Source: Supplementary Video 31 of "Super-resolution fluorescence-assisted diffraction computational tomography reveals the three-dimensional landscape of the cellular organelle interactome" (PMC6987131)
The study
The authors build a microscope that combines label-free optical diffraction tomography (ODT), which maps refractive index in three dimensions, with super-resolution fluorescence imaging (Hessian SIM), and use it to follow organelles in living cells.

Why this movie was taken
It is one of four movies (Videos 28-31) of cultured human mesenchymal stem cells (hMSCs), a set that includes different types of ageing hMSCs. The material available does not say which hMSC type or genotype is in this one. Only the ODT channel is shown, with no fluorescent label. Grey level gives the refractive index difference (Δn) from -0.013 (black) to 0.027 (white); brighter means higher refractive index, that is, denser material. Single panel. The printed clock reads minutes:seconds, from 00:00 to 08:10, with frames about 10 s apart (50 frames). Scale bar 5 µm.

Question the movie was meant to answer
Which structures of high and low refractive index are present in this stem cell, how many are there and where, and how do they behave over several minutes?

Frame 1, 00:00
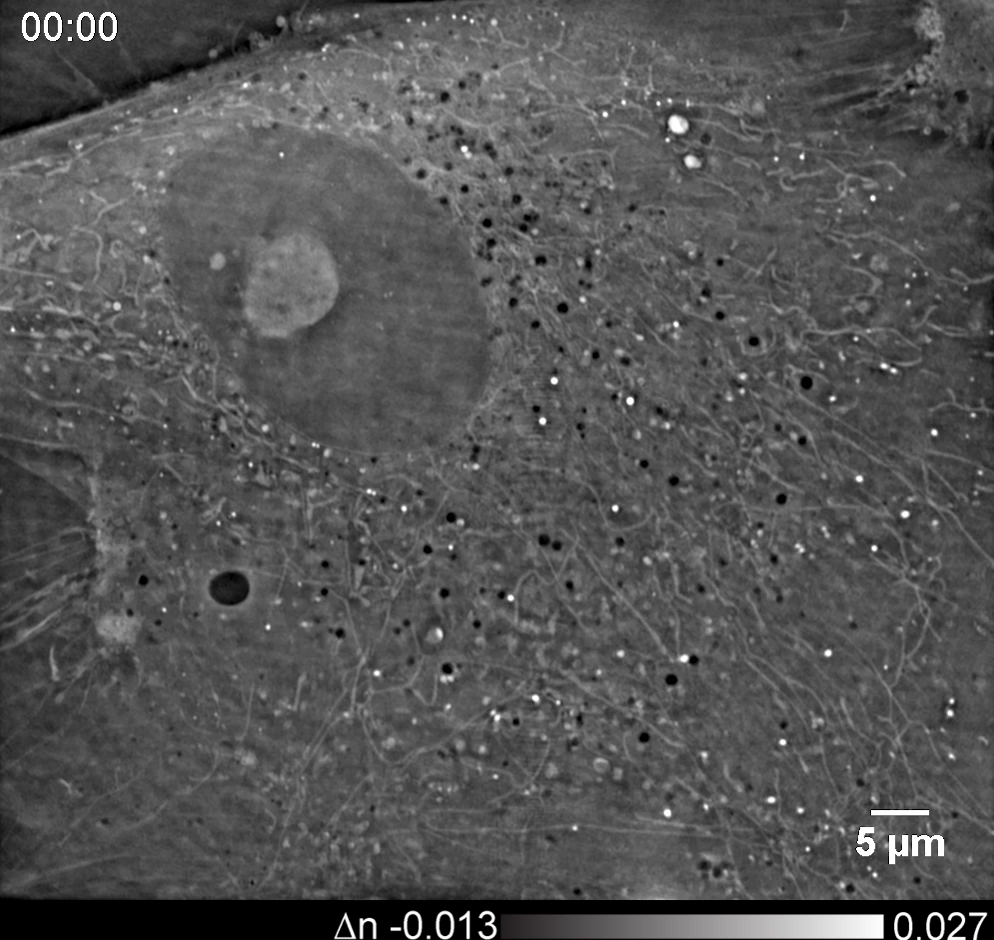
This is a spread, adherent human mesenchymal stem cell, and its own material supplies the contrast: protein- and lipid-rich compartments have a high refractive index, watery ones a low index. The cell is in interphase, with an intact nucleus nearly 30 µm across. Its nucleoplasm is less dense than the surrounding cytoplasm, while one nucleolus about 8 to 9 µm wide and a small companion stand out, as expected where RNA and protein concentrate for ribosome assembly.

Thread-like mitochondria run through the cytoplasm, tangled beside the nucleus and longer and straighter toward the periphery. The compact, very dense granules are probably mostly lipid droplets, which were the densest organelles in another label-free study [PMC12727127], though dense lysosomes could look similar. Well over a hundred round, low-index bodies, mostly 0.5 to 1 µm wide, must hold dilute fluid; large low-index vacuoles in other cells came close to culture medium in density [PMC10669708]. They crowd one flank of the nucleus and thin out farther away. One reaches about 3.5 µm, perhaps through fusion or swelling, and lies near a notch crossed by straight fibres. The authors describe such "dark-vacuole bodies" in other cells as arising near the nucleus, contacting organelles and finally collapsing into the plasma membrane.

The movie can test whether these vacuoles travel, fuse or vanish within eight minutes. Their abundance may reflect ageing or stress, but one cell of unknown genotype cannot establish that.

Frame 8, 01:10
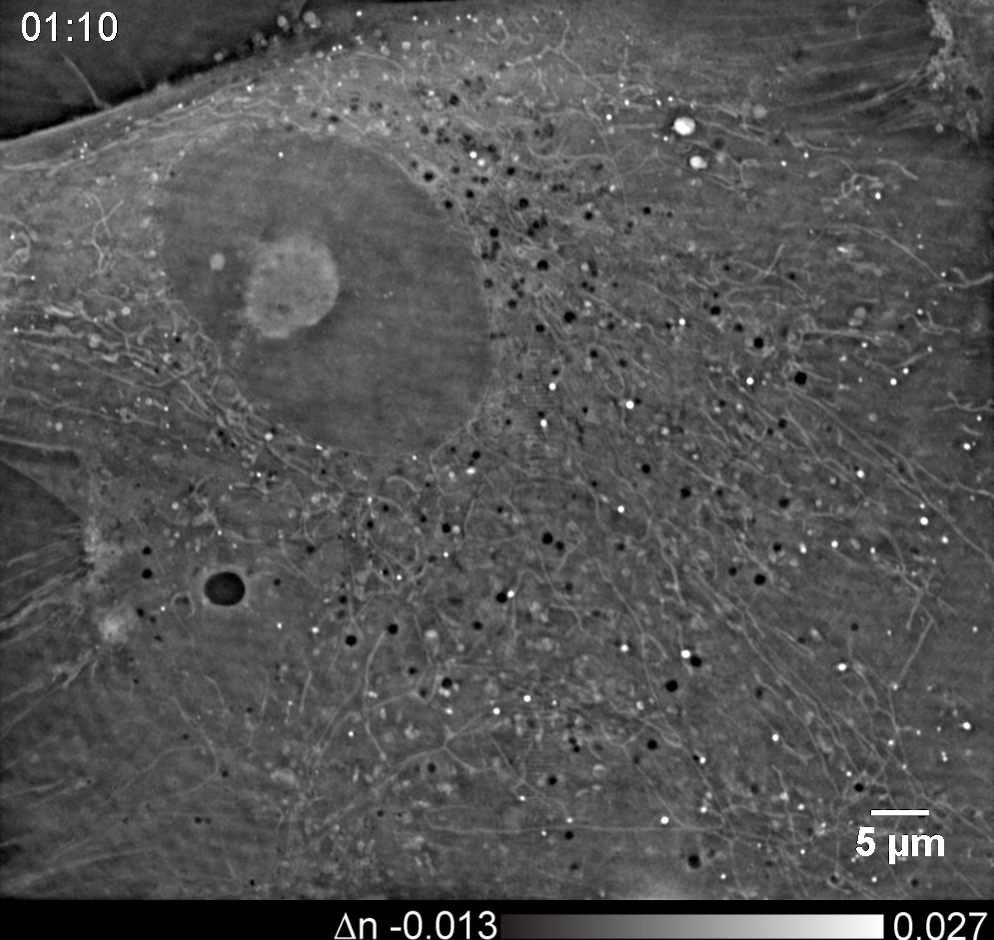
The cell is moving its organelles around a nearly stationary nucleus, and it may already be fusing small vacuoles. The nucleolus keeps its shape while mitochondria bend and shift within tens of seconds. Many still run in parallel toward the periphery, probably along microtubules carrying motor-driven traffic. Most vacuoles that can be followed end within about 1 µm of where they began.

Below the nucleus, two small vacuoles draw together from 00:00 to 00:30, nearly touching; at 00:40 a single round vacuole about 1 µm wide replaces them and stays single beside a dense granule. A second pair nearby is likewise replaced by one body at 00:30, which then becomes larger and darker. Fusion fits both. In one optical section, though, one vacuole could leave as its partner rises into focus, and both products are somewhat larger than the visible parts would make.

Contact alone does not force fusion, because two other neighbours stay side by side throughout. Another vacuole keeps company with a dense granule for the whole 70 seconds, which suggests tethering, though proximity in one plane cannot prove membrane contact. The largest vacuole shifts slightly without obvious swelling or collapse.

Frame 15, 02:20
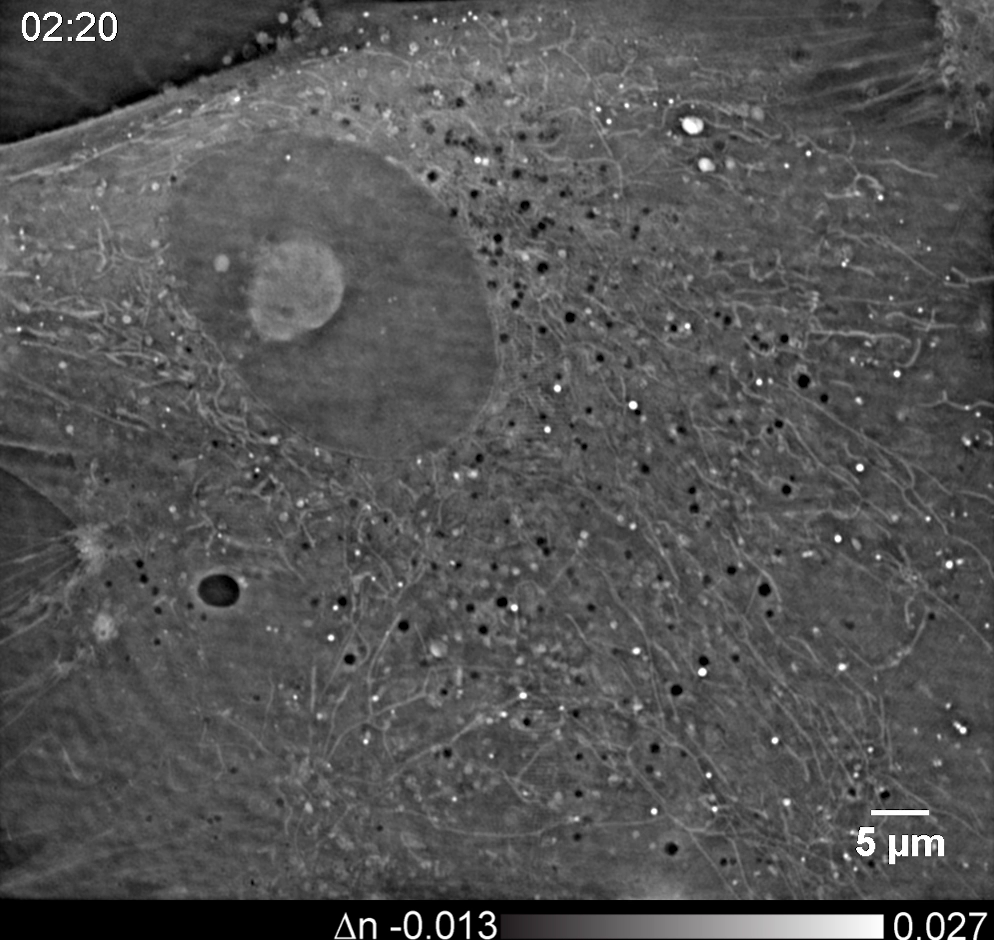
The cell keeps its vacuoles in touch with dense granules even as both are jostled. In two vacuole-granule pairs below the nucleus, the granule swings part way around its vacuole, yet their edges stay within a few tenths of a micrometre. That is compatible with tethering, but weak evidence for it: most vacuoles that can be followed move only about 0.5 µm in these 70 seconds, so unattached neighbours could also stay close, and the surrounding cytoskeleton could confine them together.

Vacuole motion is uneven: one far below the nucleus shifts about 2 µm, mostly in the first 30 seconds, then hovers. That stop-and-go pattern fits brief motor-driven transport followed by anchoring. The two neighbours below the nucleus remain distinct, but the larger fades late on; it may be leaving the optical section, so this is not evidence of collapse.

Mitochondria keep reshaping, including a long, straight thread that bows. The largest vacuole stays nearly constant in size, and no fusion or release is convincing.

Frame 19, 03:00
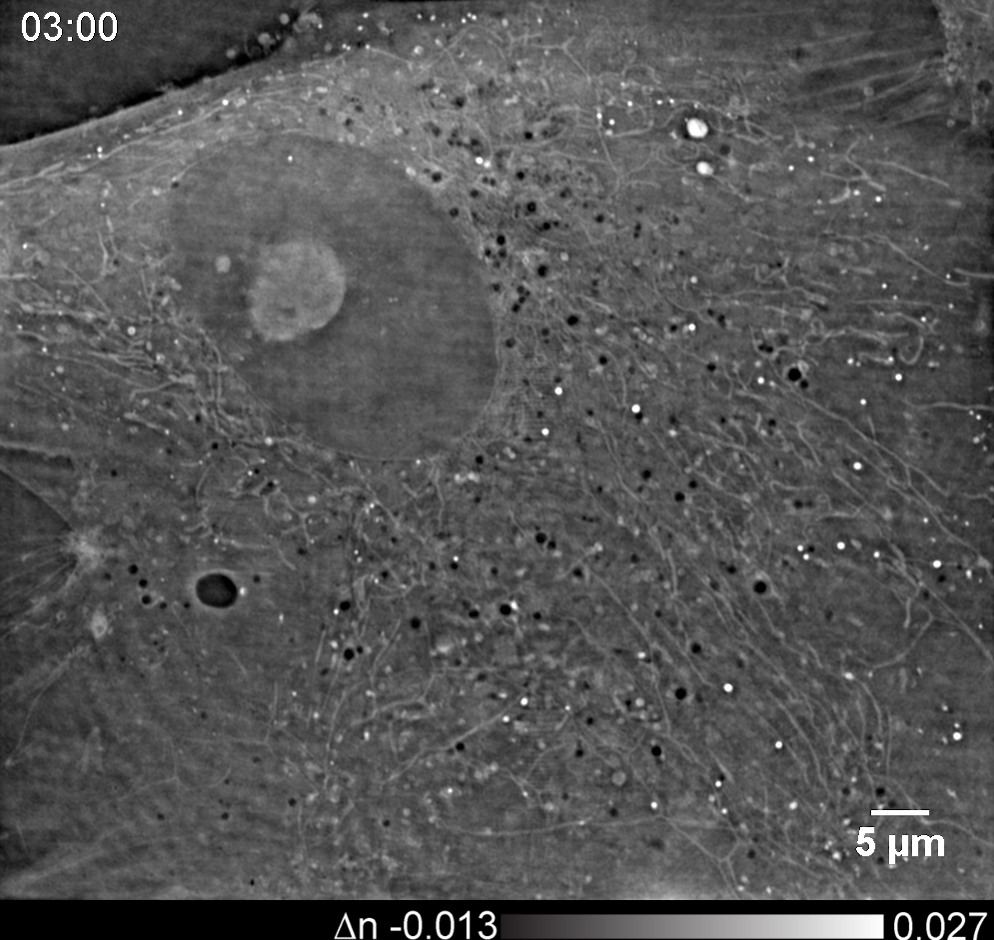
The cell lets go of at least one vacuole-granule contact, so these associations are reversible. A vacuole and dense granule well below and to one side of the nucleus touch at 02:20 and are still close at 02:40. Over the next 20 seconds the granule moves steadily outward while the vacuole shifts slightly the other way, leaving them about 4.4 µm apart centre to centre. Motors probably carried the granule along the microtubules that seem to align the mitochondria here. Because both organelles stay round and of similar size, nothing suggests that contents were exchanged. This tempers the earlier tethering argument: some proximity may be a brief attachment or chance.

Another vacuole, far below the nucleus, is sharp and dark at 02:40, pale and blurred about 2 µm away at 02:50, and only a faint smudge by 03:00. Collapse into the plasma membrane is possible, but the lingering, moving smudge fits a vacuole sliding out of the optical section at least as well. The largest vacuole remains stable.

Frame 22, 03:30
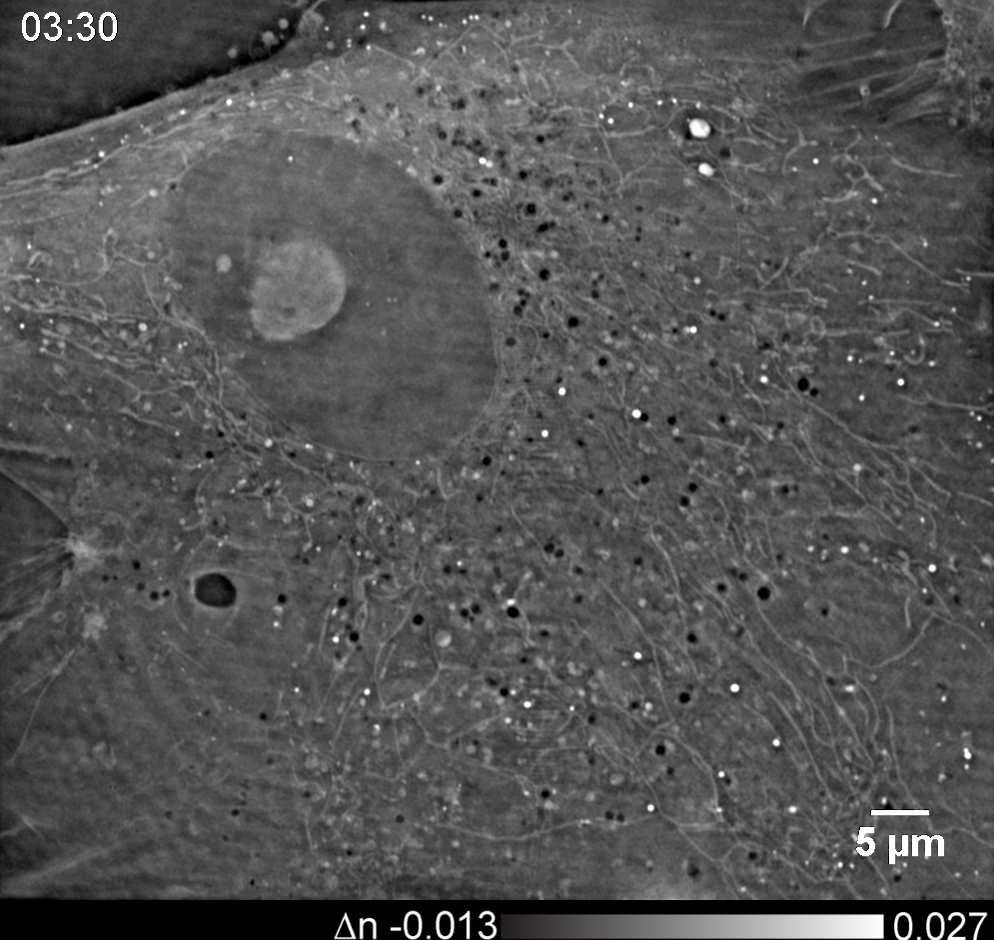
The cell moves neighbouring vacuoles together without merging them. Beyond the nucleus's vacuole-rich flank, a larger vacuole and its small companion jump about 1.7 µm in the first 10 seconds and end about 1 µm from their start, keeping nearly the same spacing. A shared cytoskeletal track, a tether or local cytoplasmic flow could carry both. Below the nucleus, a granule changes from the side of its vacuole to the top yet stays against it, so that contact outlasts the separation seen earlier elsewhere.

Far below the nucleus, a vacuole about 1 µm wide is sharp again at 03:10, less than 1 µm from where one was last sharp at 02:40. It is probably the same vacuole, so the earlier fading was passage through the optical section rather than collapse. By 03:30 a blurred body, probably this one, lies nearly 3 µm farther out. Nearby, one dark body resolves into two; fission is possible, but so is an overlapping pair separating.

At the far margin, thin curled folds appear over the straight fibres by 03:30, probably membrane beginning to ruffle, perhaps from a neighbouring cell. The largest vacuole stays nearly constant, and no fusion is convincing.

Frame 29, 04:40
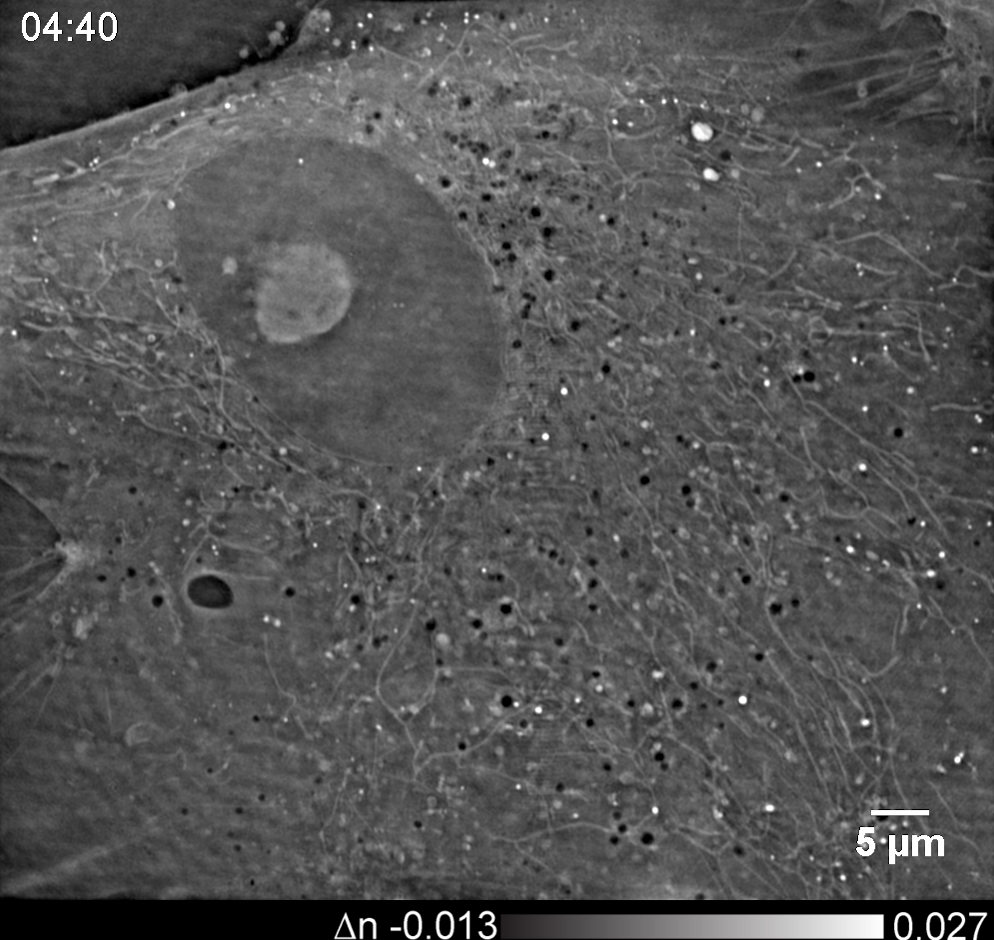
The cell probably fuses two vacuoles here. Below the nucleus, two vacuoles each about 0.8 to 0.9 µm wide draw together and touch at 03:40; at 04:00 one round vacuole about 1.05 µm wide takes their place and stays single through 04:40. Two touching spheres of those sizes would make one of about 1.1 µm. One vacuole sinking as the other rises into focus could still look similar.

Other contacts persist without merging. A granule stays on top of its vacuole until 04:30; at 04:40 it dims to a blurred patch at the same edge, so it has probably slipped slightly out of the section rather than been released. Beyond the vacuole-rich flank, the small companion passes over the larger vacuole between 03:50 and 04:20 to its opposite side, keeping about the same spacing, as a tethered pair would.

Far below the nucleus, a vacuole with a dense granule against it shifts about 4 µm in one 10-second step by 04:20, fast enough for motor transport if it is the same body, then closes on a pair without merging. At the far margin the folds become a broad sheet with a rounded front. The largest vacuole becomes slightly more oval, without clear swelling or collapse.

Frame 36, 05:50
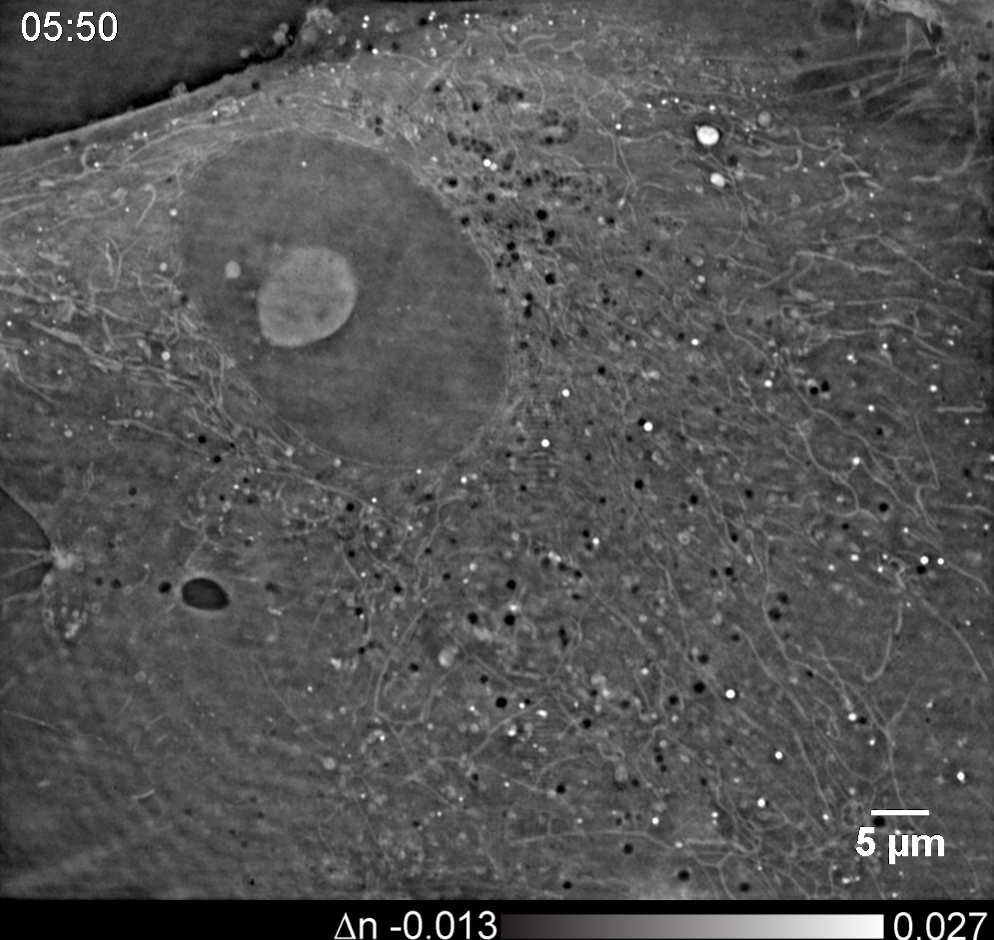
The cell keeps some vacuoles together while it rearranges others. Toward the periphery, among the parallel mitochondria, a large vacuole and its smaller neighbour stay paired throughout. The neighbour swings from beside its partner to nearly above it at 05:20, back at 05:30, and up again by 05:50, with centres always about 1.6 to 1.9 µm apart. They remain two bodies, so a shared tether or tight cytoskeletal space is likely. Below the nucleus, the granule that had blurred is sharp on its vacuole again at 04:50 and is still there at 05:50, so that contact never clearly broke.

Farther below the nucleus, a vacuole nearly 1 µm wide, with a smaller body against it, persists until 05:00, but from 05:20 a short string of smaller dark bodies occupies its place. Fission could produce this, though small vacuoles entering the optical section as the larger one leaves would look the same.

Another vacuole ends closer to the largest one without joining it, while one on the opposite side fades by 05:50. Several small vacuoles disappear nearby as the nucleolar outline sharpens, so a slight focal shift probably explains some losses. The largest vacuole lengthens from about 4.0 to 4.3 µm while narrowing slightly, so it changes shape without clear swelling. At the far margin, bright folds now hang across the straight fibres, consistent with active ruffling.

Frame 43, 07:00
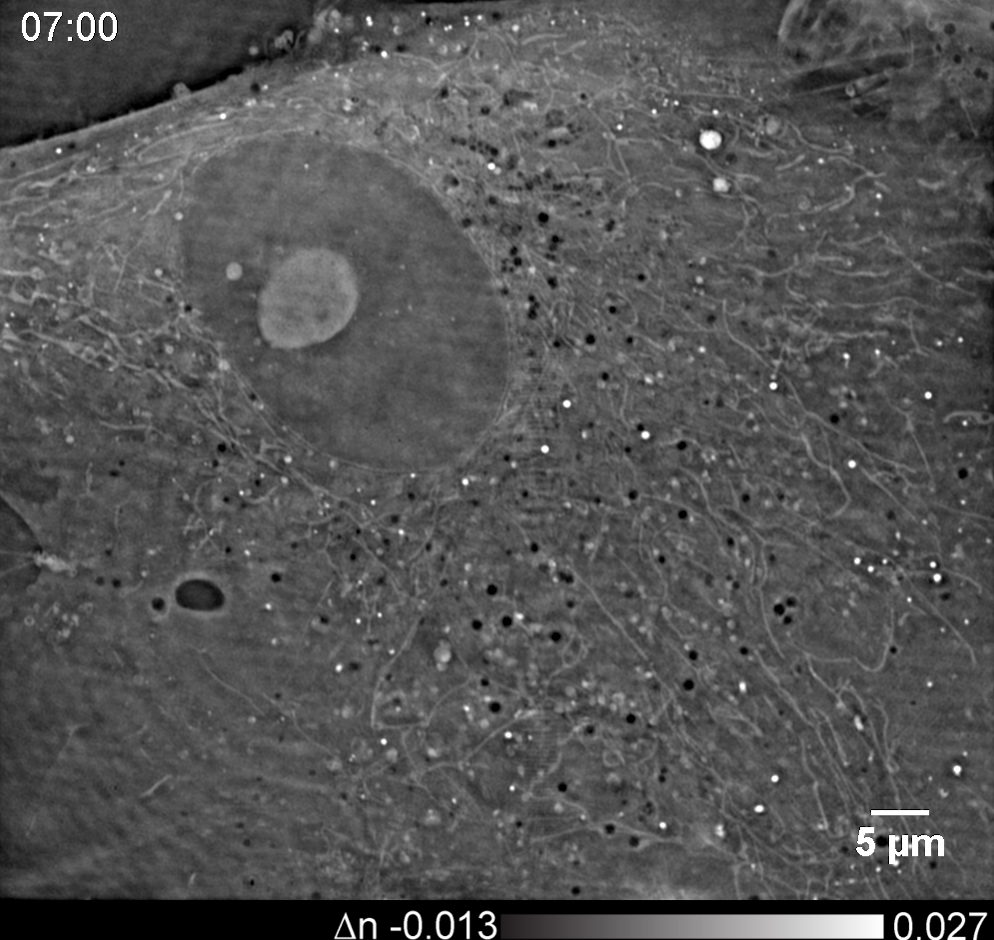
The cell builds small vacuole clusters without fusing them. Toward the periphery, the previously tracked pair lies side by side at 06:00. A second small body appears as a speck beside the larger vacuole at 06:20 and is distinct by 06:40, and all three remain tightly grouped but separate through 07:00. A third vacuole may have entered the optical section, or a partner may have divided; shared tethering probably keeps the cluster together.

Some vacuoles fade and return, which argues against collapse in those cases. The one opposite the companion of the largest vacuole, faint at 05:50, is dark again at 06:20 and present at 07:00. Below the nucleus, another pales at 06:40 and a similar one occupies its place by 07:00. Movement through the imaging plane explains this best. Dense granules do the same: just below the nucleus two sit side by side until 06:30, then one fades. The largest vacuole keeps its size while its close companion swings partway around it.

At the far margin, the curved folds spread away from the margin and across the straight fibres, covering part of them by 07:00. This is probably ruffling membrane with remodelling actin, although it may belong to a neighbouring cell.

